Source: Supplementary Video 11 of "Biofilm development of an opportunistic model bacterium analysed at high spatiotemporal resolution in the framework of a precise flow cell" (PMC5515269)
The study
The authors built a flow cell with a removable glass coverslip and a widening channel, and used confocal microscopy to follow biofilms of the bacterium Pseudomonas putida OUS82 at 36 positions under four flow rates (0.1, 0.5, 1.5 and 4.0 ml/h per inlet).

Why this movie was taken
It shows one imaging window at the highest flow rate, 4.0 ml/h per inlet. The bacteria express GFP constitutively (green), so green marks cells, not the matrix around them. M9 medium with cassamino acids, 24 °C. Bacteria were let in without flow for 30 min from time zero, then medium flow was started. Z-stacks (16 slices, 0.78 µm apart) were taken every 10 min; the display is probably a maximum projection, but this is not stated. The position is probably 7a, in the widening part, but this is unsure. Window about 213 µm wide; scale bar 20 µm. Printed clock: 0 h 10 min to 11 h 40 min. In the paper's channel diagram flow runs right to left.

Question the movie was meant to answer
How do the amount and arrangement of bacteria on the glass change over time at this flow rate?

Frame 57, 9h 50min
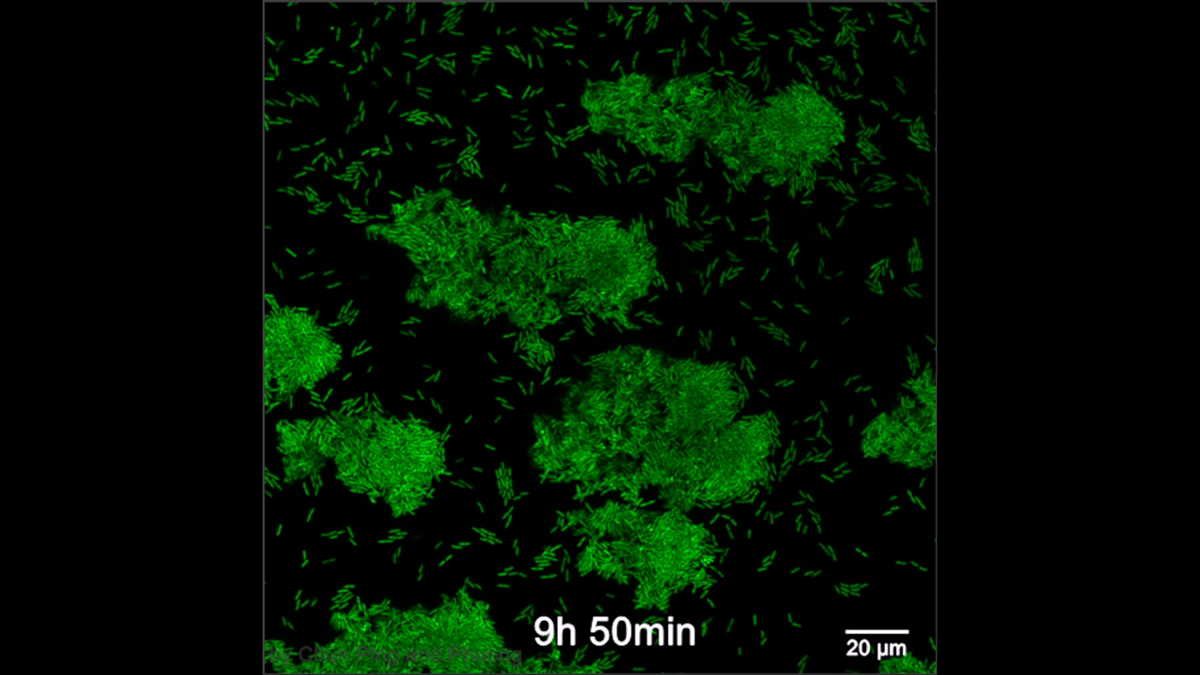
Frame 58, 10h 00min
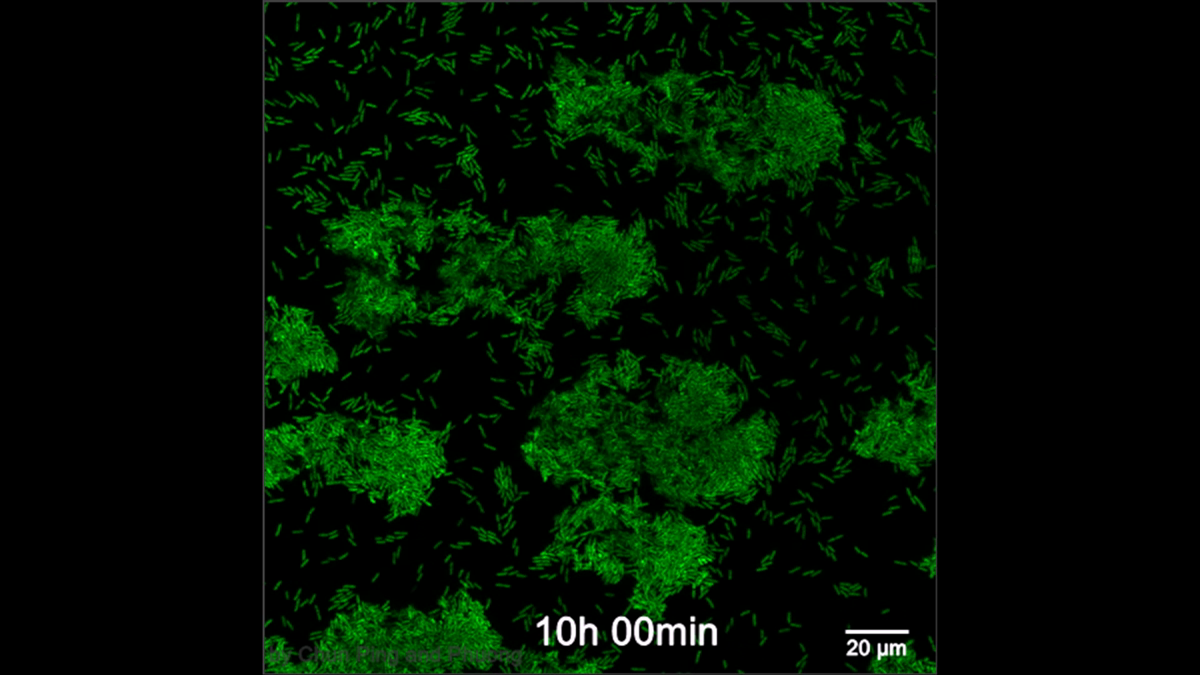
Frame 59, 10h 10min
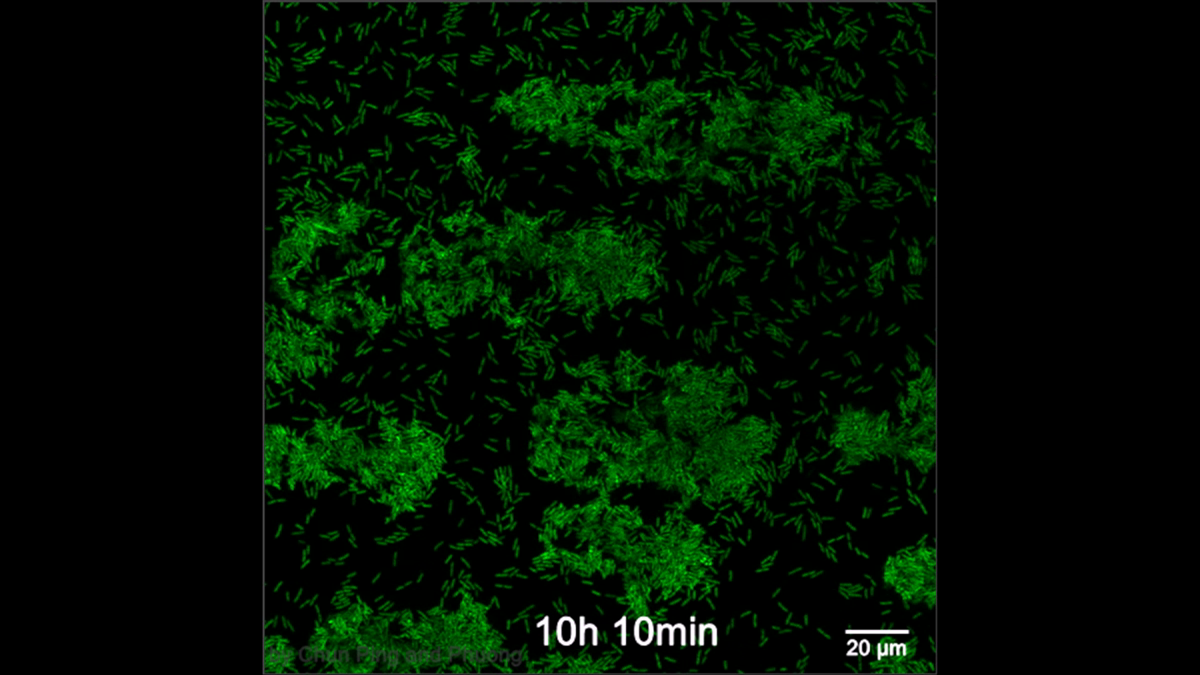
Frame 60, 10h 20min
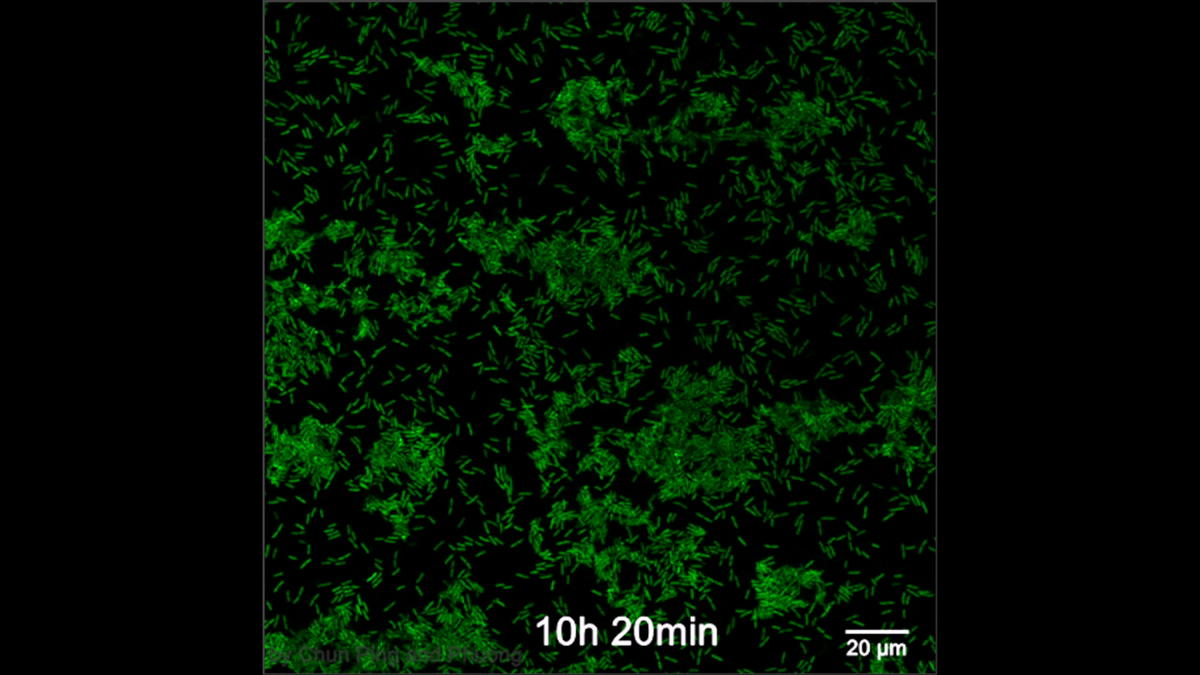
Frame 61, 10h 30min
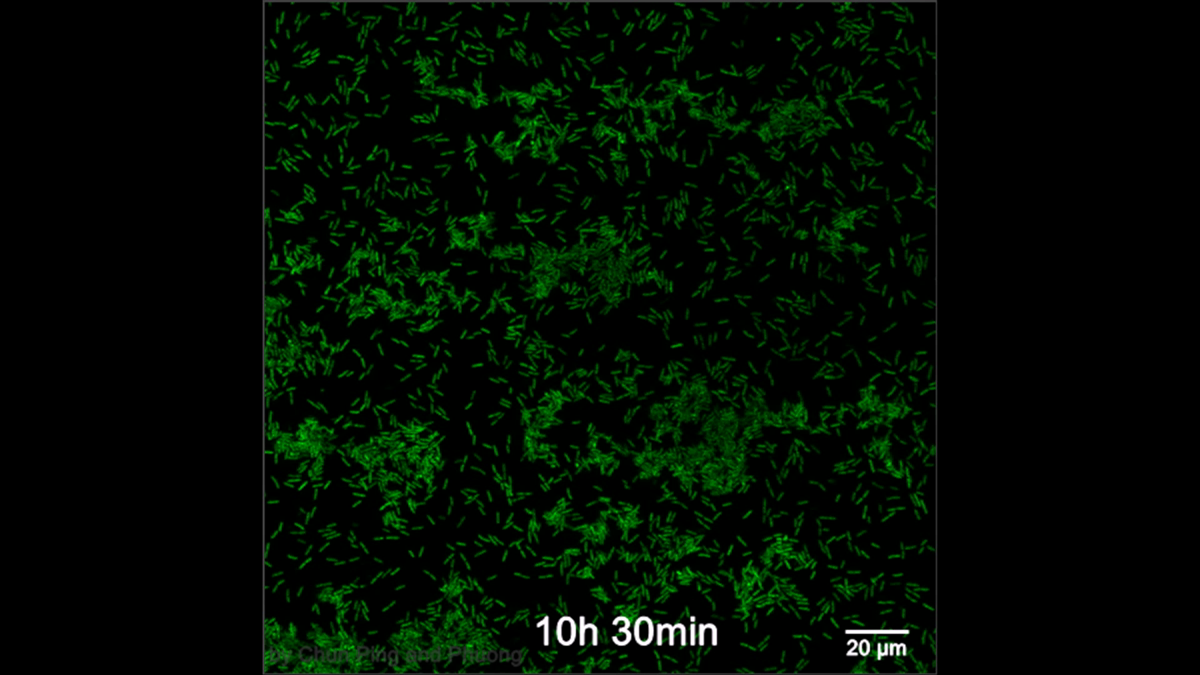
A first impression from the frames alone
Two-step collapse: colony biomass slips first, then glass-bound settlers let go across the window. Seen: from 9h50 to 10h10 loose colony biomass stretches and slides while nearly all neighbouring settlers keep their sites. From 10h20 settlers also leave, near and far from clumps, and loss peaks by 10h50. Known: in P. putida, falling cyclic-di-GMP lets LapG cut LapA and release cells. Inference: drag explains sliding of thick biomass but not scattered loss of flat single cells. A shared release signal may act first where the grip is weakest, or break-up may come first and release follow. GFP cannot show LapA or matrix.

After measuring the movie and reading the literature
Colonies crumble first, then glass-bound cells let go
In one filmed window, a bacterial film's thick colonies tore and slid for about 20 minutes while 98 of 103 long-settled single cells and small groups stayed put, and then 139 of 273 were still in place after one later ten-minute step; the cause was not tested.

First, what speaks against generality: a clear colony-first lag was found in this window and in only one of four comparable panels, and no test of cause can be run on these movies.

At the end of growth, large Pseudomonas putida colonies in this window break up. I registered the frames and followed cells and small groups already on the glass for at least three frames. From 9h20 to 10h00 at least 0.99 stayed per interval, and 98 of 103 stayed to 10h10, while correlation of the dense regions between frames fell from 0.69 to 0.36. Settlers then left: 0.83, 0.73 and 0.75 kept, and about 139 of 273 from 10h40 to 10h50. The next interval was back at 0.97. The few losses before 10h10 were mostly on clump paths and may be sweeping. The late loss was not: 0.42 (of 118) kept off every clump path, against 0.51 overall. Chance overlap, dimming and match tolerance alter the figures but not the pattern. The glass was not emptied, because cells kept landing.

Video 7 shows position 7a at four flow rates. At 0.5 ml/h settled cells held at 0.96 or more for about 30 minutes while colonies began to fail, then left, down to 0.19 of 166 in one interval. At 0.1 ml/h they fell to 0.25 of 104, with the order unresolved. At 1.5 ml/h settled cells, though few, left as colonies began to shrink. In the other 4.0 ml/h run colonies collapsed while 0.82-1.00 held on per interval. So the second step is not fixed, even at one flow rate.

That run is a different experiment: its missing time points differ and it began with more colonies. This movie's pump record is unknown.

The likeliest account, not shown here, is adhesion falling throughout the population, with colonies failing first. Steep loss at 8- and 40-fold lower flow argues against drag alone. LapA cutting on starvation is known in this species, but GFP reports neither adhesin nor matrix. A brief physical disturbance remains a serious rival, because the loss stops within one frame.

The paper reports sloughing and total dispersal and cites this movie for it, but the text and Figures 3-6 give no settler timing; Figures 1 and 2 and several videos were not viewed. The nearest work I opened describes P. putida cells leaving and re-attaching before sudden colony collapse. What is added is an order of events in one window and one panel: a new case of known dispersal.

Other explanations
1. Physical event (flow surge, bubble, syringe work) causing or adding to the 10h40-10h50 loss, about 28%. For: 0.51 then 0.97 in successive intervals, window-wide, absent in the other 4.0 run, no flow log. Against: loss already under way from 10h10; steep one-interval losses also at 0.1 and 0.5 ml/h. The only missing cycle in growth, 8h50, is more than an hour earlier.
2. Break-up causes release (fragments, enzymes or surfactant from upstream), about 10%. For: order in time here and at 0.5 ml/h. Against: no local gradient, though upstream supply would give none; 1.5 ml/h shows no lag.
3. Sweeping by moving clumps, about 5% for the late loss. For: clumps slide, and the few 10h00-10h10 losses were mostly on their paths. Against: late loss is as high or higher off paths.
4. Imaging artefact, about 2%. Against: registration, intensity, 0.97-0.98 kept straight afterwards.

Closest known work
Nearest: PMC4309448 (opened in passages): P. putida IsoF in flow cells; induced cells leave microcolonies singly, may re-attach in the void spaces, then microcolonies suddenly collapse, via putisolvin. Same: collapse and re-attachment. Differs: no later loss of glass-bound cells in the passages read. Left as new: the order and lack of clustering near clumps, in one window plus one panel.
PMC5515269 (source, opened): same event as bulk sloughing and dispersal; no settler timing in what I read.
PMC5741744 (opened in passages): P. putida dispersal at onset of stationary phase through the stringent response and BifA; plate assays in the passages read.
PMC7949062 (opened in passages): single surface P. aeruginosa detach in response to a self-made molecule; other species, added product.
PMC3032545 (abstract only): c-di-GMP, LapD and LapA release in P. fluorescens.
Gjermansen 2005 and 2010 (P. putida starvation dispersion): seen only as references, not opened; could already hold part of this.

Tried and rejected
Drift, warping and dimming as the cause of apparent loss. Left/right and top/bottom dependence: none clear; distance: weak reverse trend only. Alignment with flow: no consistent effect. Recent arrivals leave more often at nearly every interval (age 0: 0.29 against 0.51 at 10h40-10h50), so the main test uses settled objects only. Larger patches held better at most intervals, but the overlap test favours them. Movie as position 7a of the plotted run: rejected. Frames repeated after a panel's last time point in Video 7 were not used. A clear repeat at 0.1, 1.5 and 4.0 ml/h was sought and not found.

